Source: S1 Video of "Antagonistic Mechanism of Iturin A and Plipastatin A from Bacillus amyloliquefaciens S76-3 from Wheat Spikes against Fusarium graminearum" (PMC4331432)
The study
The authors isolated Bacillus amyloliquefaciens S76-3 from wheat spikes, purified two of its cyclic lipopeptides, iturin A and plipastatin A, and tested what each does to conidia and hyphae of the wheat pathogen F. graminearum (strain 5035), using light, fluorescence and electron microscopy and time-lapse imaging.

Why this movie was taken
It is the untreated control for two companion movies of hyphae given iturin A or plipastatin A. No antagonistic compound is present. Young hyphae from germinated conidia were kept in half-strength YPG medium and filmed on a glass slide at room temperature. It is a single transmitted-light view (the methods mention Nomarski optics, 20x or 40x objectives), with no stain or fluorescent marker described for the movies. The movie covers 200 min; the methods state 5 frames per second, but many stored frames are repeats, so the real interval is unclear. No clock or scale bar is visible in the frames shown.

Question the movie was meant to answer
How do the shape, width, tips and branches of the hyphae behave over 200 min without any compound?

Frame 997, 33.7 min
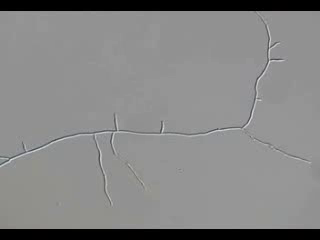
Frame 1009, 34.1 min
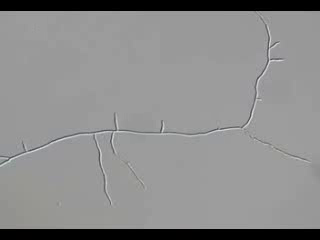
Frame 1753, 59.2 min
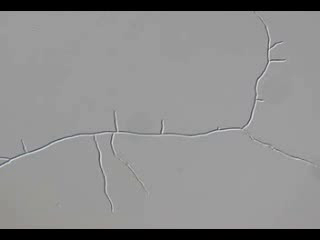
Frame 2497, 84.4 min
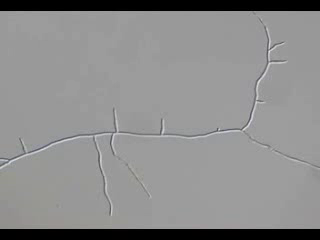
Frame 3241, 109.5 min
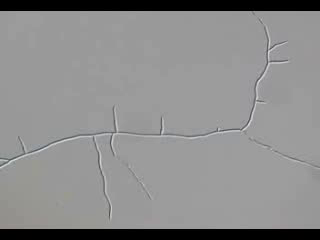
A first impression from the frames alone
A branch initial creeps for about 80 min, then speeds up while other tips are slowing. Seen: a nub appears at about 28 to 30 min, barely rises until about 110 min, then becomes a clear peg and keeps lengthening to about 185 min. The long branches and the newest branch on the upright hypha slow over the same period. Known: in Aspergillus nidulans, branches reach steady speed within 10 to 20 min (PMC9882835). Inference: the site was polarised but held below the vesicle supply, or the Spitzenkörper maturity, needed for fast growth. A local change, such as septum closure or redirected cytoplasm, then released it. Speeding up against the general trend argues for local control rather than a shared nutrient limit. Growth first toward or away from the objective, and later in plane, could mimic the delay.

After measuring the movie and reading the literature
Branch bud's sudden speed-up is probably video compression
One small side branch in an untreated Fusarium movie seems to creep for 80 minutes and then speed up, but its tip was being cut off at the edge of a video-compression block until that moment, so the two-step start is probably not real.

What would settle this, uncompressed frames or z-stacks, is not available, so the true tip position during the creep cannot be read directly.

The movie shows an untreated young Fusarium hypha putting out side branches. A nub before the bend was said to creep for 80 minutes, then accelerate while other tips slow. The nub is real: it appears at about 28 min and ends about 8 pixels, near 17 um, tall. After drift correction its raw rate is 0.030, 0.025, 0.066 and 0.042 px/min in successive windows, so a kink near 110 min is in the pixels. All 5 other measured tips end slower than they began. Of 2 initials filmed from emergence, only this one is slow then fast.

The kink coincides with a coding boundary. From 33 to 108 min the tip sits at row 127.04 +/- 0.22, at the edge of a compression block, while the parent sinks 2.1 pixels. It loses 68% of its contrast in one row, against 30% once free. In 5 of 5 control branches the sharpest tip step also falls on block edges more often than chance and is sharper there, though only weakly in R60. Height judged from the uncut row gives rates of 0.058 then 0.036 px/min, with 0.046 afterwards: no slow-then-fast pattern. Constant-rate synthetic branches passed through MPEG-1 acquire delays and catch-up.

Several results limit this. Slowing of controls near edges is only a trend (p = 0.09), and some stalls lie away from edges. No simulation matched the trace. The one-row height over-corrects near release, 4.69 pixels at 107 min against 4.58 at 125, so a small real acceleration may remain.

I put compression as the main cause at about 75%. A steady rate is inferred, not measured. That this one late branch did not slow like its neighbours may be real. Septum closure, redirected cytoplasm and Spitzenkörper maturation are untested; nothing in this movie can show them.

The paper does not report this branch, and Fig 6 crops it out; Fig 5, S1 Table and S3 Fig do not bear on it. Both companion movies are drug-treated and cannot replicate it. Even a true slow-then-fast start would be a familiar kind of event: Neurospora branches speed up several-fold when the endocytic cap becomes a collar (PMC12387980), and Aspergillus branches accelerate for 10 to 20 min after emergence (PMC9882835).

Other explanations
1. Real slow-then-fast start: about 15%. For: raw kink; row-128 over-correction leaves room for a small one; such a change is reported in Neurospora (PMC12387980). Against: coincides with the block edge; about 1 px; peg's largest departure from a straight line (0.85 px) is within the 0.58-1.04 px by which control branches depart from their own smooth curves, although the controls were given a quadratic and the peg a line; 1 of 2 initials.
2. Septum closure, redirected cytoplasm or Spitzenkörper maturation: a cause that cannot be tested here, as none is resolvable; under 5% as something this movie can show.
3. Growth first out of focus: about 5%. No z information. Against: tip is sharper, not blurrier, while creeping.
4. Uneven clock: under 5% for the kink. A brightness jump occurs at frame 1011, 34 min, not 110 min. Against: 3 of 5 other tips slow across 108 min. R60 rises 0.043 to 0.059 as it passes column 288, also a block edge. Several branches stall together near 144-147 min, so a short clock or coding freeze there is possible, but that is not the kink.

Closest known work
PMC12387980 (opened), nearest: Neurospora crassa branches grow slowly with an endocytic cap (2.23 um/min), then faster with a collar (12.00 um/min, n = 17), a change associated with the Spitzenkörper. Same: slow then fast branch start. Differs: species, much faster rates, markers. What would be left as new if the kink were real: one unmarked F. graminearum branch with a long slow phase; the kind of event is known.
PMC9882835 (opened): Aspergillus nidulans branches approach steady speed within about 10 to 20 min of emergence, so acceleration itself is ordinary.
PMC10213032 (opened): Podospora lateral-branch statistics; passages read gave no start-up trace.

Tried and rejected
Drift alone: rejected, the kink survives local registration. Threshold choice: rejected, thresholds 15 to 30 agree. First simulation flawed by a contiguity rule; redone. Slowing of controls near edges: not significant (p = 0.09). Peg's own normalised sharpness in a check (1.62) discarded because the plateau window falls on the parent hypha for so short a peg; a check used a fixed plateau. Other movies as replicates: unsuitable.

